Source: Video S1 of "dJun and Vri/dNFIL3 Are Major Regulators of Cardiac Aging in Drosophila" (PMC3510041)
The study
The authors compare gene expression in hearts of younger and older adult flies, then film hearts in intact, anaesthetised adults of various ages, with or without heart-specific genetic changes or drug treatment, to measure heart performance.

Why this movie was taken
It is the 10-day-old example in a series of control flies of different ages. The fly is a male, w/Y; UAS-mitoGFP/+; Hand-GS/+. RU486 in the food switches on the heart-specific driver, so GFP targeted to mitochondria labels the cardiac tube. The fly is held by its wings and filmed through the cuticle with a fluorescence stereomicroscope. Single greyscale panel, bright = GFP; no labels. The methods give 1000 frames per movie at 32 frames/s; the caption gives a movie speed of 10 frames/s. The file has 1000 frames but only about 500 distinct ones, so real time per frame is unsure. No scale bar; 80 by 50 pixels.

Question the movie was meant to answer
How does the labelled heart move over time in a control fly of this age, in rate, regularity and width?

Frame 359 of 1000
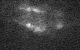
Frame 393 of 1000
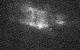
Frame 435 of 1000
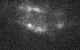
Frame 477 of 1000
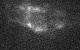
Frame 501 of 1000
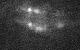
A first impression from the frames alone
At the same chamber width the wall has two forms: strand while closing, compact spots while reopening. In 683 the chamber is narrow with two compact spots close together and almost no strand. In 685, one distinct image later, it is similarly narrow but a strand crosses between more separated wall ends. In 884 and 913 a thin strand already spans a chamber that is still wide. In 999 the spots stay drawn in while the broader wall begins to open. A uniformly contracting tube would pass through the same forms in both directions. This loop suggests that a local ring (circular muscle, ostial pair or valve pair) starts early and releases late relative to the broad wall. The background does not explain it. The ring could act as a functional closure that limits backflow, which is a guess.

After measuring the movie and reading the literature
One fly heart chamber shows two wall forms
At the same chamber width, the beating heart of one 10-day-old fly shows either a bright strand across the chamber or a pair of compact wall spots; the spots probably mark reopening, that the strand marks closing is only inferred, and a local valve-like ring is not shown.

What cannot be settled comes first. The movie has only about two distinct frames per beat, so neighbouring pictures such as 683 and 685 are about half a beat apart, not one movement. Deciding between a local ring, a travelling contraction and depth motion needs faster, depth-resolved film with ostial or valve labels; that cannot be done here.

The two forms are real in this one fly. At mid width, 150 frames split into 47 with a strand across the chamber, 88 with compact wall spots and 15 between, by an index that tolerates sideways drift. Width against further shape components makes a ring with an empty middle. Sharpness and total light are similar, so whole-field focus does not explain it.

Their place in the beat is less sure. Two successive spots frames widen in 8 of 8 pairs, and rising frames with a wide frame next are 22 spots and 4 strand of 30, so spots probably mark reopening. Against this, falling frames are 7 spots and 1 strand of 10, and 6 of 6 frames before two narrow ones are on the spots side. That the strand is closing is inferred: it is the rarer form, and closing takes fewer frames than opening in 4 of 4 other movies. Strand pairs rise 4 and fall 3 of 9. The ring's turning direction is unresolved, and the rate implied by strand = closing is higher than the paper's average.

The local ring is weakly supported. Spot separation follows broad width with a loop of only about 1 px; below 18 px the spots are not drawn in early on the strand side, though the 18-20 px bin goes the other way. A valve pair fits worse: spots are furthest apart in the widest chamber, whereas larval valve cells are reported to seal in diastole.

The likelier cause is ordinary: regions contracting out of step. In the strand form the left is 0.75 closed and the right 0.44; the spots form is more even. The four other movies, all older flies, also differ between closing and opening (4 of 4), but none shows strand against spots (0 of 4). Blur probably contributes; blends alone do not fit.

In the parts opened, the source paper reduces each heart to a single-line width trace and does not mention this. The nearest opened work treats contraction and relaxation as separate processes in intact adults. What remains new is two wall forms at one width in one heart.

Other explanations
1. Local ring (circular muscle or ostial pair) starting early and releasing late, about 10%. For: at narrow widths the spots are 0.7-1 px closer on the spots side (late release, if spots = reopening), and a faint strand is present in a wide chamber (885). Against: on the strand side the spots are not drawn in ahead of the broad wall but slightly further apart below 18 px; pattern missing in 4 of 4 other movies. Above 18 px the spots are 0.9 px closer on the strand side (n=28 and 12), the one bin that favours an early start.
2. Intracardiac valve pair, about 5%. Against: spots are furthest apart in the widest chamber, while larval valve cells are reported to seal the lumen in diastole and elongate and open in systole. A larval comparison only.
3. Exposure blending of wide and narrow images alone, about 12%. For: the narrow mean contains the strand. With nine end-members the strand residual falls to 0.046. Against: that is still about twice the same-class 0.024, and the spots form fits worse still (0.065 against 0.030).
4. Whole-field focus, noise, compression or drift, about 5%. Against: sharpness 81 and 78 and bimodality with a drift-tolerant index. Local depth motion is not excluded and is part of the main explanation.
5. Two beat types (for example forward and reversed beats) rather than closing and reopening, about 3%; it would account for the mixed order tests, and is not excluded.

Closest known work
Nearest opened: PMC5362267 (passages), intact adult flies with a fluorescent heart marker. It separates contraction from relaxation, reports slower relaxation with age and contraction much less affected, and segments anterograde and retrograde beats. Same: closing and opening are distinct processes. Differs: wall position at one line, no strand or spots form. Left as new: only that one young heart shows two wall forms at one width.

PMC11925464 (passages opened): larval valve cells seal the lumen in diastole and elongate and open in systole; it says adults have additional valves and allow retrograde flow. Same: a cell pair changing shape with the beat. Differs: timing opposite to these spots, mostly larval.

PMC6447591 (abstract only): OCT segmentation of the conical chamber and ostial sections. PMC10130661 (abstract only): review of fly heart models. Wasserthal 2007 and Dulcis and Levine 2005, on heartbeat reversal, were seen only in a reference list.

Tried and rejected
Against my reading or not decisive:
- Fixed-column strand index: rising and falling triples alike (-0.43, n=34; -0.48, n=15) and 6 of 6 frames before two narrow ones on the spots side (the script stopped before its later tests; fixed columns may suffer from drift).
- Drift-tolerant index: falling frames 7 spots to 1 strand of 10; entering wide runs of two 6 strand to 7 spots of 14; leaving them 4 to 6 of 13; wide runs of three, entry 1 to 2 and exit 0 to 2.
- Phase step on the ring: near half a cycle, direction unresolved; runs of short steps 30 one way, 16 the other; smoothed peak 0.532 in the strand-closing direction would imply about 8.5 beats per second at 16 frames per second, faster than the paper's 6.3-6.6. The opposite direction would give about 7.5.
- Strand in S2, S3, S6, S7: lumen/wall ratio closing and opening 0.63 and 0.70, 0.60 and 0.63, 0.50 and 0.48, 0.34 and 0.32; no strand on closing.
Rejected: unregistered PCA, whose PC2 was mostly drift; whole-field defocus; two-image blending as sufficient.

